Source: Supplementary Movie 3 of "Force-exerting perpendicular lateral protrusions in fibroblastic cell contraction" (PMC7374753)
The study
The authors culture cells on suspended, fibronectin-coated polystyrene nanofibres of controlled layout, a model of aligned extracellular matrix, and film cell shape and cell-fibre interactions. The fibres also serve as force sensors, because force can be calculated from how far a fibre bends.

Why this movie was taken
It is one of several movies of different cell types on aligned fibres. It shows a mouse myoblast of the C2C12 line; no drug treatment is stated. It is a single-panel, transmitted-light phase image with no fluorescent marker. The thin, roughly horizontal lines are parallel fibres (about 250 nm diameter, made 8–10 µm apart); the thick vertical bars near the two sides match the supporting fibres (over 1 µm diameter, 350 µm apart), to which the thin ones are fused. Any arrows are added by the authors. The printed clock (hours:minutes:seconds) runs from 00:00:00 to 01:00:02; the frame interval is not stated for this movie. Scale bar 50 µm.

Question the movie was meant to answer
How do the sides of a C2C12 cell on parallel fibres behave over time, and how does the cell interact with the fibres around it?

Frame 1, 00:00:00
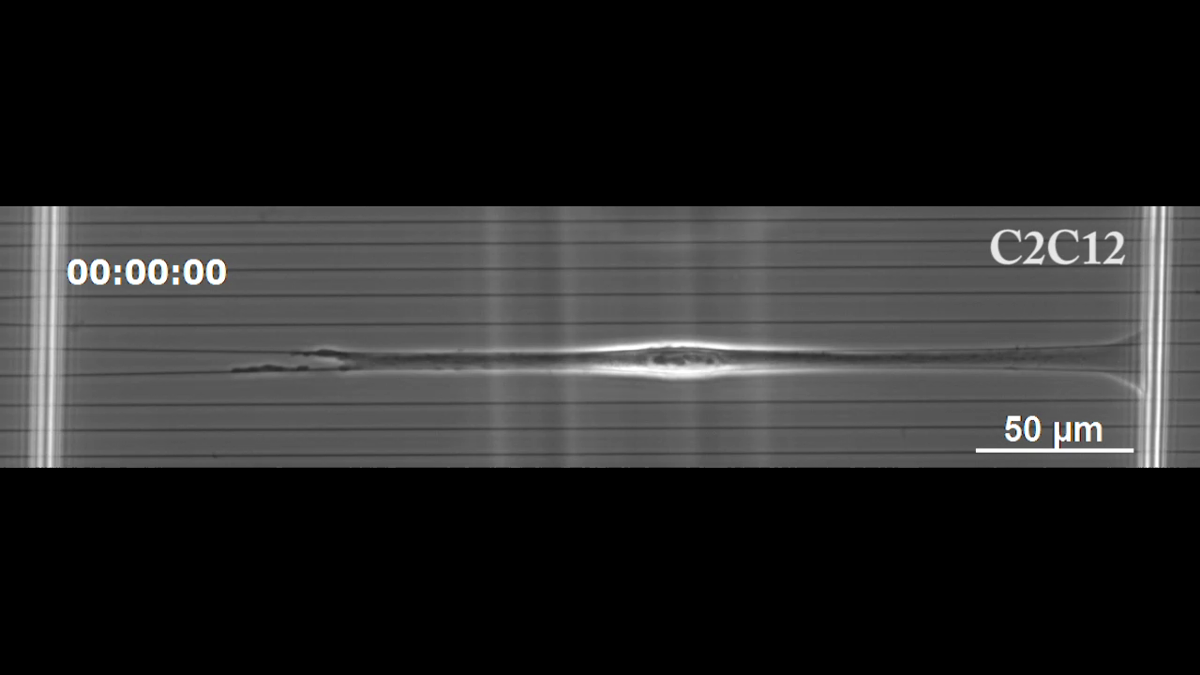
A single C2C12 myoblast, a mouse muscle precursor that can later fuse into myotubes, is stretched between parallel fibres in a strongly polarised, quiet state. It grips the fibronectin coat through integrins, which cluster into adhesions coupled to actin. In other cells on such fibres, adhesions concentrate toward the two ends, and myosin II pulling between them tensions the cell and draws the flanking fibres inward, so fibre bending reports force.

Here the cell reaches nearly 300 µm. One end splits into two slender tips, each following its own fibre, while the other fans out onto the thick supporting fibre, where there is more surface to hold. The bright phase halo marks a thick, spindle-shaped middle, which probably houses the nucleus among dark granular organelles. The fibres beside the forked end appear closer together than their neighbours, consistent with inward pulling, though one frame cannot separate that from uneven spacing.

The free sides are the test. Cortical tension should keep them smooth, whereas local actin assembly could push out lateral protrusions that reach a neighbouring fibre, attach and pull. At present the sides are nearly smooth, with only slight irregularities along one edge beside the cell body, and nothing visibly bridges to the adjacent fibres.

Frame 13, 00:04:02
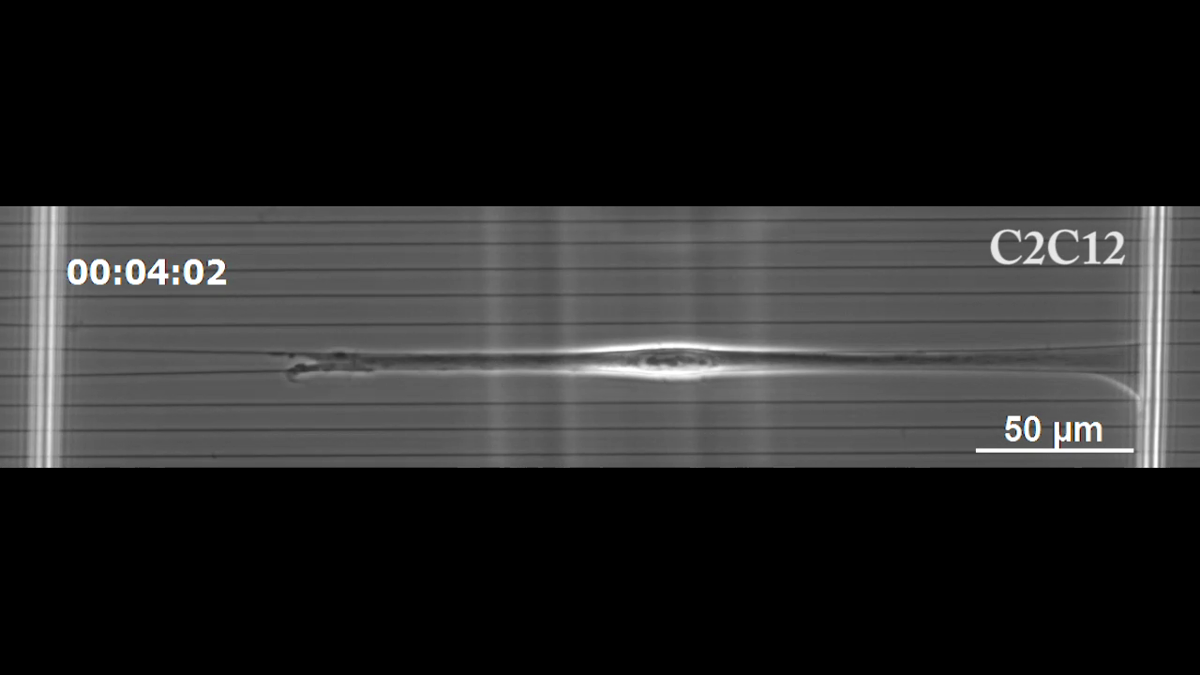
The myoblast is remodelling its grip at both ends while its middle stays under tension. At the forked end, the longer tip has pulled back about 17 µm along its fibre, leaving a small curled remnant, while its partner has advanced roughly 7 µm and the cell has filled in part of the notch between them. Probably integrin adhesions in the long tip let go and actomyosin reeled it in, while actin assembly pushed its partner forward, so "quiet" was too strong for this end. At the support fibre, one corner of the fan has withdrawn while the other has crept 1–2 µm along it.

The newly bared fibres visibly converge toward the cell from their anchor, strengthening the case for inward pulling. The granules in the cell body have shifted about 2 µm toward the fork, too little to call migration.

The irregularities on one side have smoothed and faint ones mark the other. Neither side reaches a neighbouring fibre, so any lateral activity is small and short-lived.

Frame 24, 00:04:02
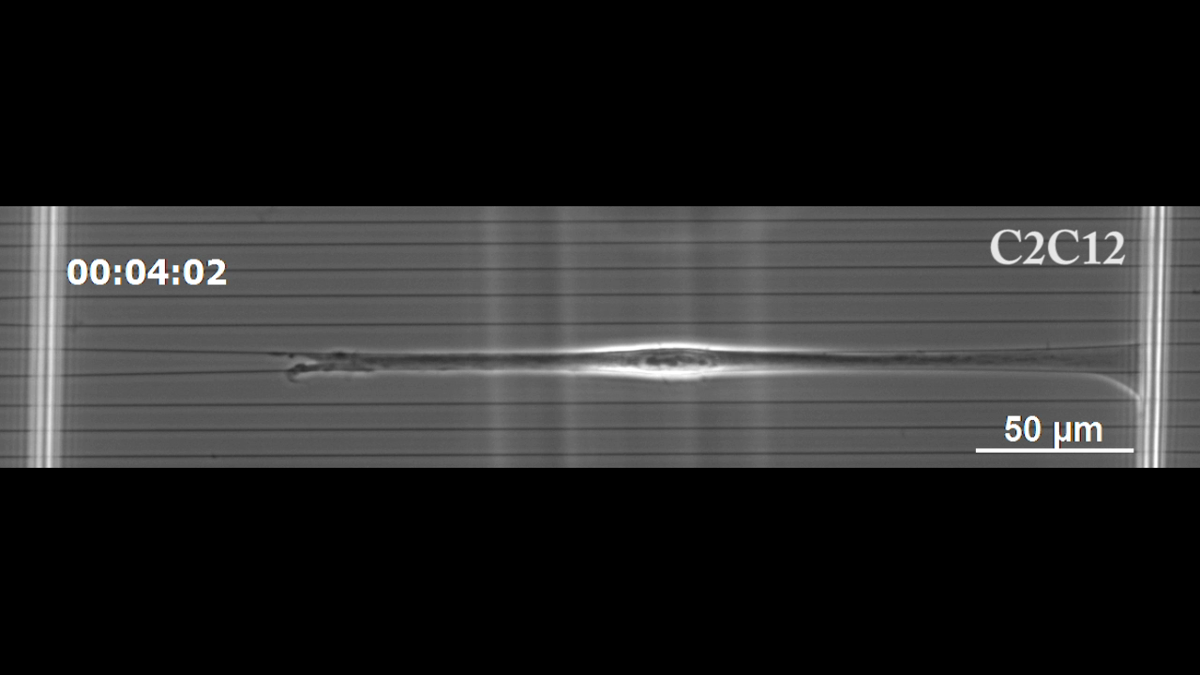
The myoblast shows no new behaviour here because the clock has not advanced: it still reads 00:04:02, and the tips, cell body, fan and fibres are unchanged. This is the same moment held on screen, so the stillness says nothing about how stable the adhesions or the sides are.

The held view does show how tension shapes the cell. Where the fan meets the support fibre, its free edge curves inward as a smooth arc between two attachments. Cells commonly take this concave form when contractile actin along an unattached edge pulls against adhesions at its ends. The same balance probably keeps the long sides nearly straight. Small dark irregularities lie along the process near the fork, but none extends to a neighbouring fibre, and without elapsed time they cannot be called growing or retracting.

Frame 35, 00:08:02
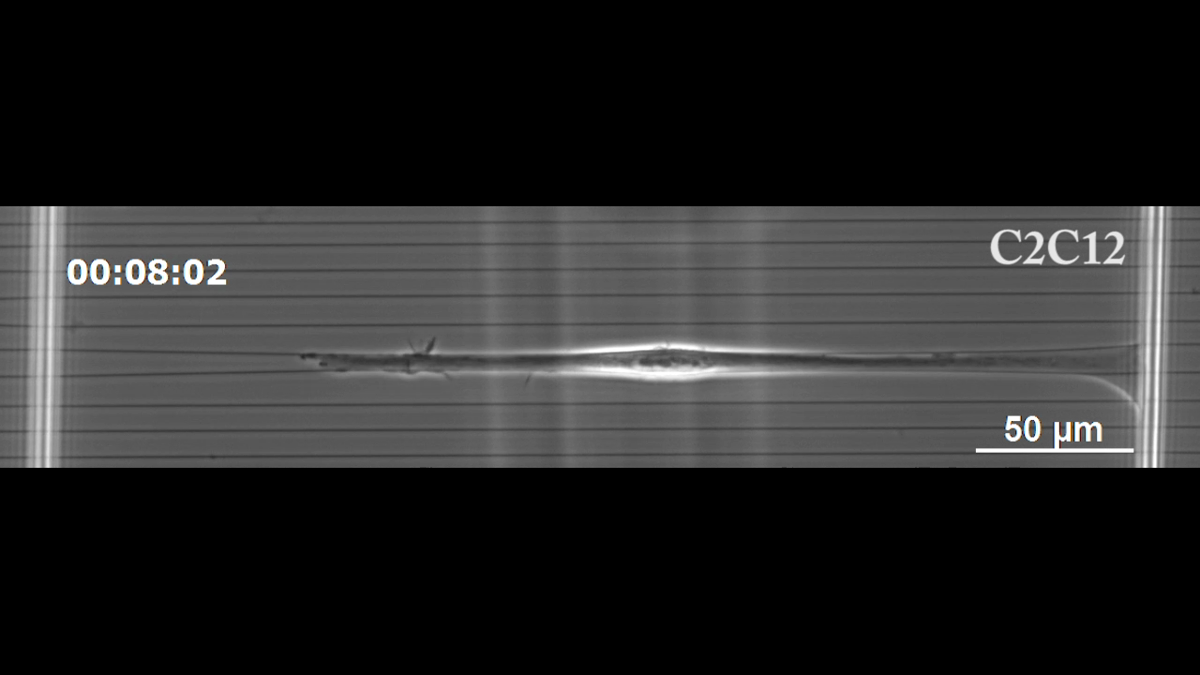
The myoblast has switched on its sides: within four minutes it has put out slender lateral protrusions where the edges had been almost smooth. The clearest are a pair of spikes about 40 µm behind the forked end, reaching roughly 6 µm toward the neighbouring fibre but stopping short of it. Finer ones project from the opposite side, and a small one sits on the cell body. Bundled actin probably pushes them out like filopodia, though some could be strands left as the edge retracted; a label for actin would help decide. My earlier view that lateral activity is only small and short-lived now looks too restrictive.

Both tips of the fork have meanwhile withdrawn by 10–15 µm, reversing the advance of one, and the fork has closed to a blunt end. Adhesions there probably released under actomyosin pull. The flanking fibres still converge on the cell, so enough grip remains to bend them. At the other end the fan is gaining ground: its outer corner has spread another 2–3 µm along the support fibre, past the root of the next thin fibre. The cell body's granules creep about 2 µm toward the fork. No protrusion from the free sides yet transmits force.

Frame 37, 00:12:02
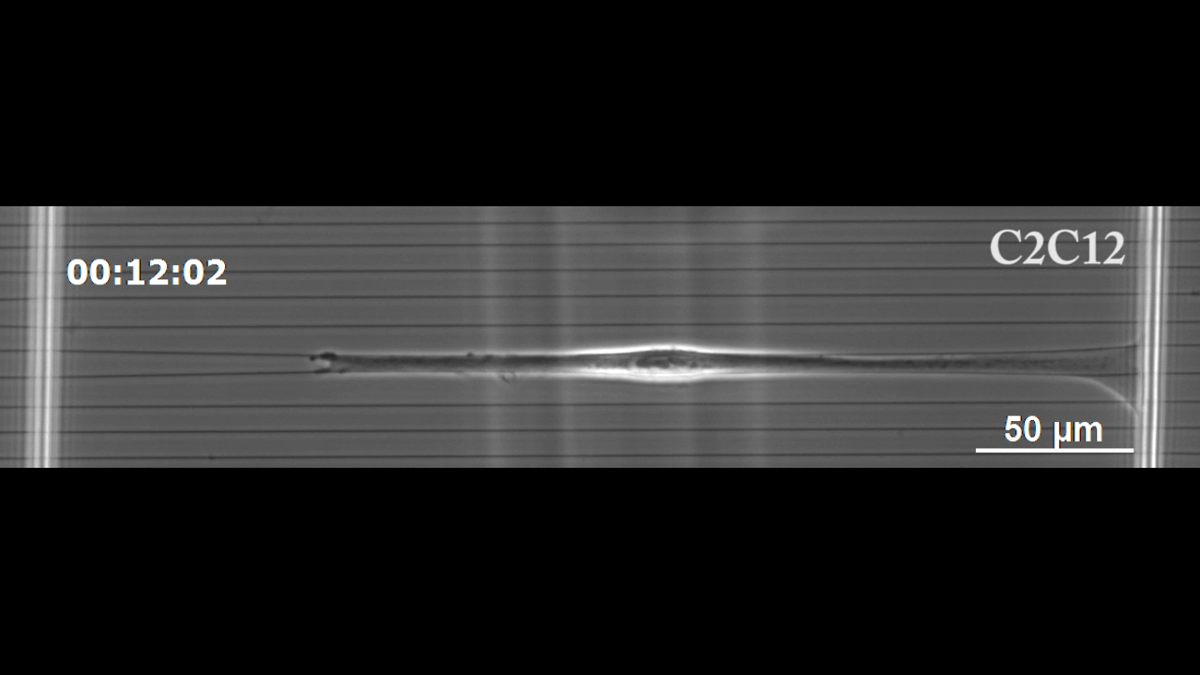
The myoblast has taken back its side protrusions as fast as it made them. The pair of spikes behind the blunt end is gone and that edge is smooth again, so these projections last only minutes. They probably lost their actin support and were resorbed because they found no fibre to adhere to, though they could also have folded back against the cell. New activity sits closer to the cell body: a small bump on one side and a curled projection on the other, both well short of the next fibres. A curl suggests a flexible strand under no tension, unlike one anchored to a fibre.

The forked end has stopped retracting as a whole: one tip has slipped back only about 3 µm, while the other has pushed out again by roughly 6 µm along its fibre. A shallow notch now separates two short, dark tips, one on each flanking fibre, so adhesion there probably persists at two points. Those fibres converge at much the same angle as before, which suggests inward pulling is holding steady while the sides turn over. The fan continues to spread along the support fibre, by another 2–3 µm.

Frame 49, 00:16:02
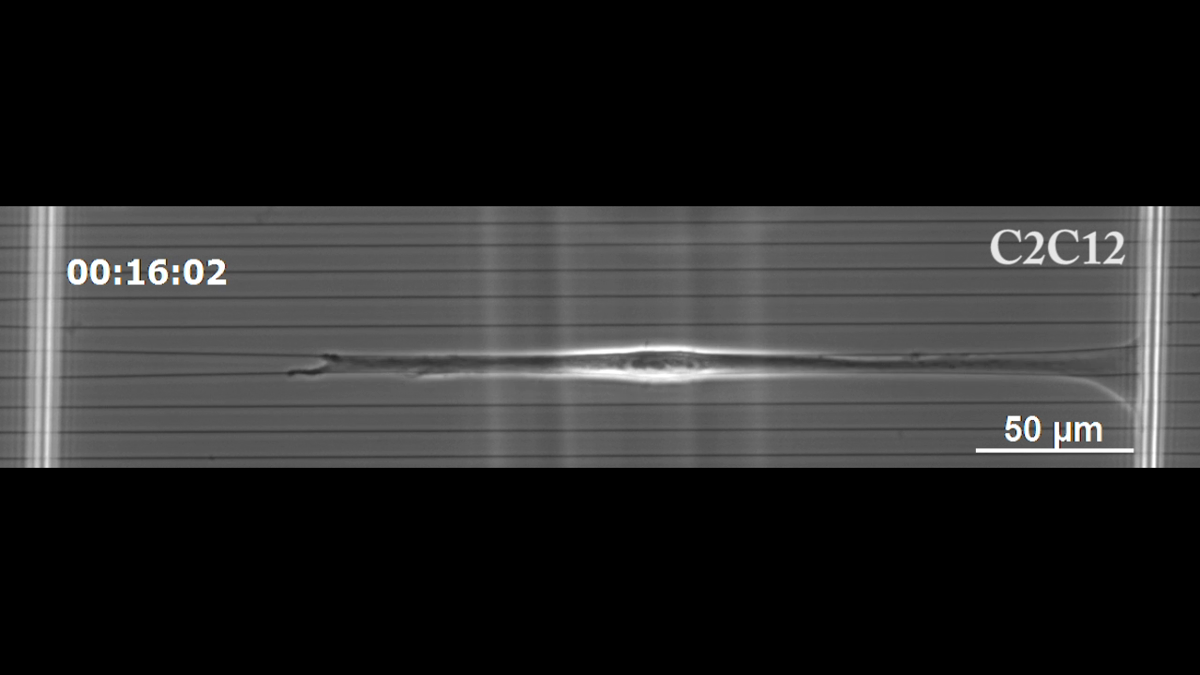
The myoblast has gone from retracting its forked end to exploring unevenly, one fibre at a time. One tip has advanced about 8 µm along its fibre as a thin, dark extension, while its partner has withdrawn roughly 4 µm. Actin assembly and new adhesion probably drive the first while adhesions release in the second, so the two tips seem to be controlled locally rather than by one contraction of the whole end. Both fibres still converge at about the same angle, so inward pulling has not measurably changed.

The sides keep turning over. The bump and the curl have gone from their previous places, while a short projection now lies close along the edge nearer the fork, a small spike rises from the cell body, and a dark irregularity appears on the process toward the support fibre. Side activity therefore occurs along much of the cell, yet none of it reaches a neighbouring fibre. The support-fibre fan holds, and the cell body moves only about 1 µm.

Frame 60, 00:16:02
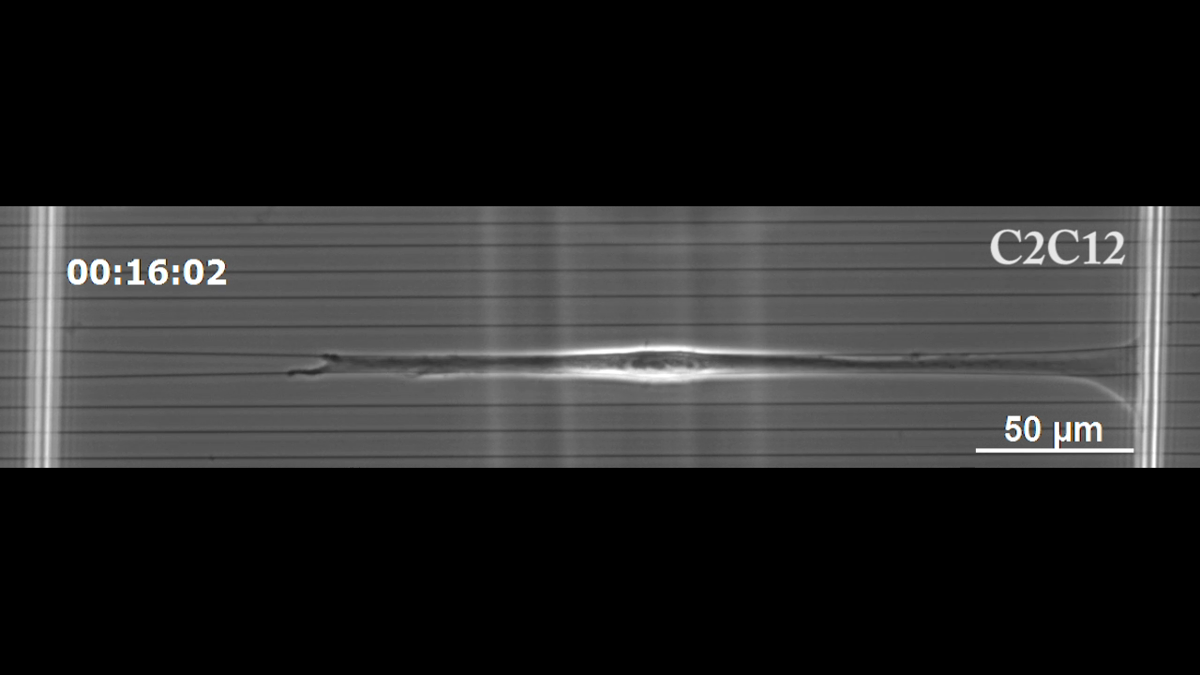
The myoblast does nothing new here, because the clock still reads 00:16:02 and the tips, sides, cell body, fan and fibres are unchanged. This is one moment held on screen, so it says nothing about how long any protrusion or adhesion lasts.

The held view does show how far the cell's side is from engaging its surroundings. The spike on the cell body rises only about 2–3 µm beyond the bright halo, leaving roughly 5 µm to the next fibre, and that fibre runs straight past it. The spike therefore has no visible contact there and exerts no detectable pull. It is probably a thin bundle of actin probing open space, although a retraction strand cannot be excluded without a label. By contrast, the fibres beyond the forked end still converge on the cell, so the visible inward pulling is confined to fibres the cell already holds.

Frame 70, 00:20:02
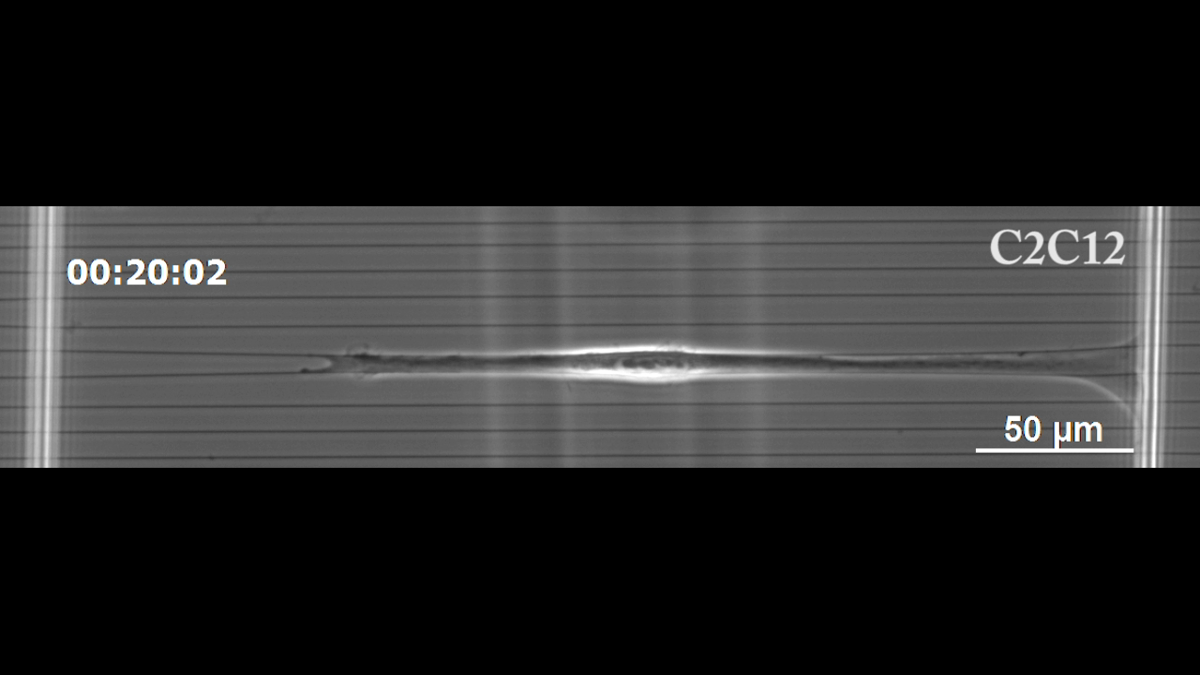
The myoblast has shifted its side activity to just behind the forked end, where both edges now carry small, ruffled or curled projections. The tallest, a curl, rises about 4 µm, still well short of the neighbouring fibre, and both neighbours stay straight. Actin assembly probably drives them close to the adhesive tips, though membrane slackened by retraction could also fold outward. The earlier projection along the edge and the spike on the cell body have gone. Faint oblique texture now roughens a different part of the body's edge, and a dark bump has appeared nearer the support fibre, too far from the previous one to assume it is the same structure.

The thin leading tip has withdrawn about 4 µm, so its advance did not last. A smooth concave edge now spans the two tips, as expected if contractile cortex is held at two adhesions. The gripped fibres converge as before, while the granules in the body have moved about 3 µm toward the fork: tension persists as the cell shifts its contents slightly, with the support-fibre fan still attached.

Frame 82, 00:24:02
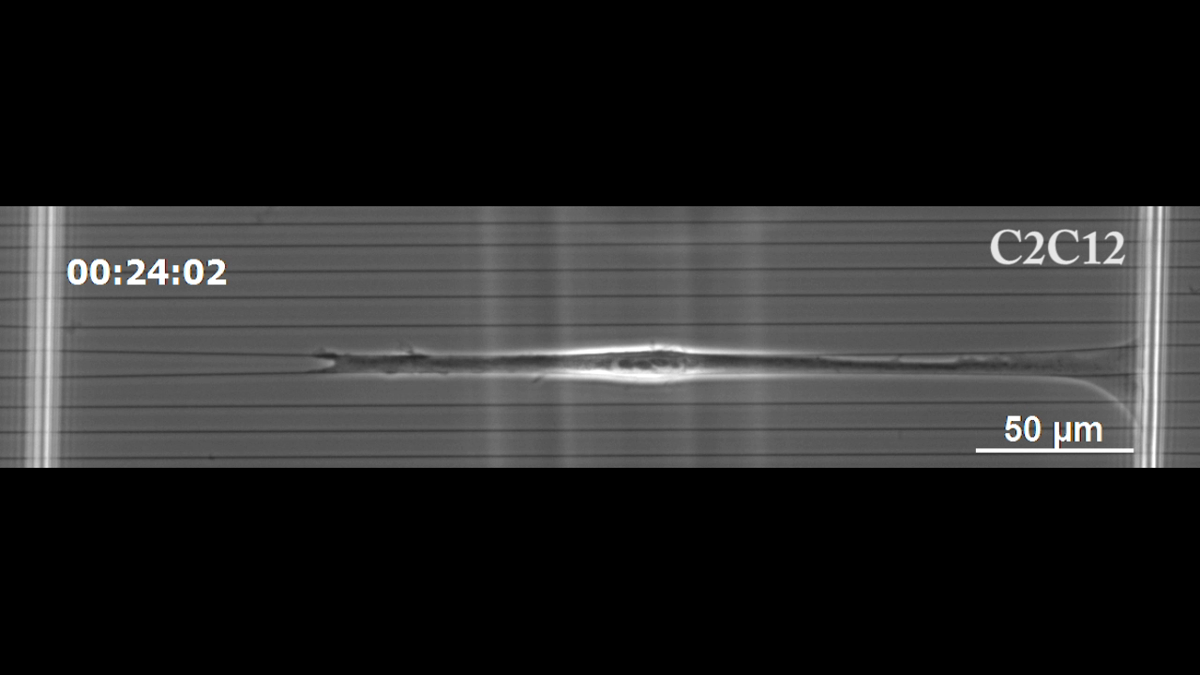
The myoblast has moved its side activity away from the fork and put its largest change in the arm leading to the support fibre. A pale seam between the process and its flanking fibre, faint there since the first minutes, has now opened into a clear gap about 45 µm long, crossed by one narrow strand and ending in an abrupt step where the cell is dark and ruffled. The cell is probably peeling from that fibre, with membrane and actin gathered at the step, although a change in local thickness could give similar phase contrast. The flanking fibre has not shifted, so the arm still pulls on it from its remaining attachments.

Near the fork, the ruffles just behind the tips are gone. A spike about 3 µm high and smaller bumps now stand some 15 µm nearer the body, and a small spike crosses the body's halo. None reaches a neighbouring fibre.

The longer tip has withdrawn by about 3 µm while its partner has darkened and advanced, so the two now end almost level. The gripped fibres still converge, and the granules shift only about 1 µm toward the fork: grip persists as the edges turn over.

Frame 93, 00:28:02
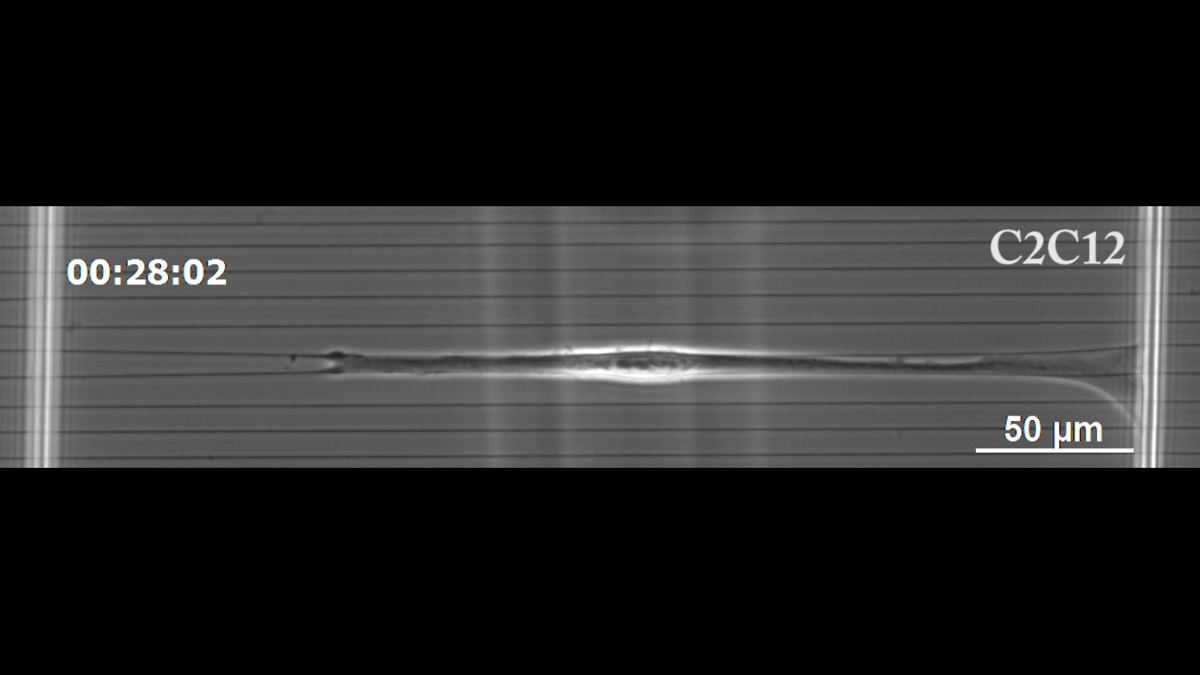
The myoblast continues to pull in its forked end and thin its other arm while it sends side spikes from the cell body. The gap in the arm has spread about 7 µm toward the support fibre and its ruffled step has smoothed, while the strand that crossed it nearer the body persists as a dark bridge. This favours progressive peeling, with the strand perhaps a residual tether to the fibre.

On the body, the small spike has probably lengthened, since a thin, slanted projection now stands at the same place, roughly halfway to the next fibre. A shorter one has appeared nearer the fork, while the spikes behind the fork have gone. That neighbouring fibre stays straight, so no contact force is detectable.

The notch has deepened slightly and one tip has rounded into a dark knob, probably gathered membrane and actin. About 12 µm ahead lies a dark speck, beyond the tip's previous reach: either the end of a very thin new extension or residue from a brief advance. The gripped fibres still converge.

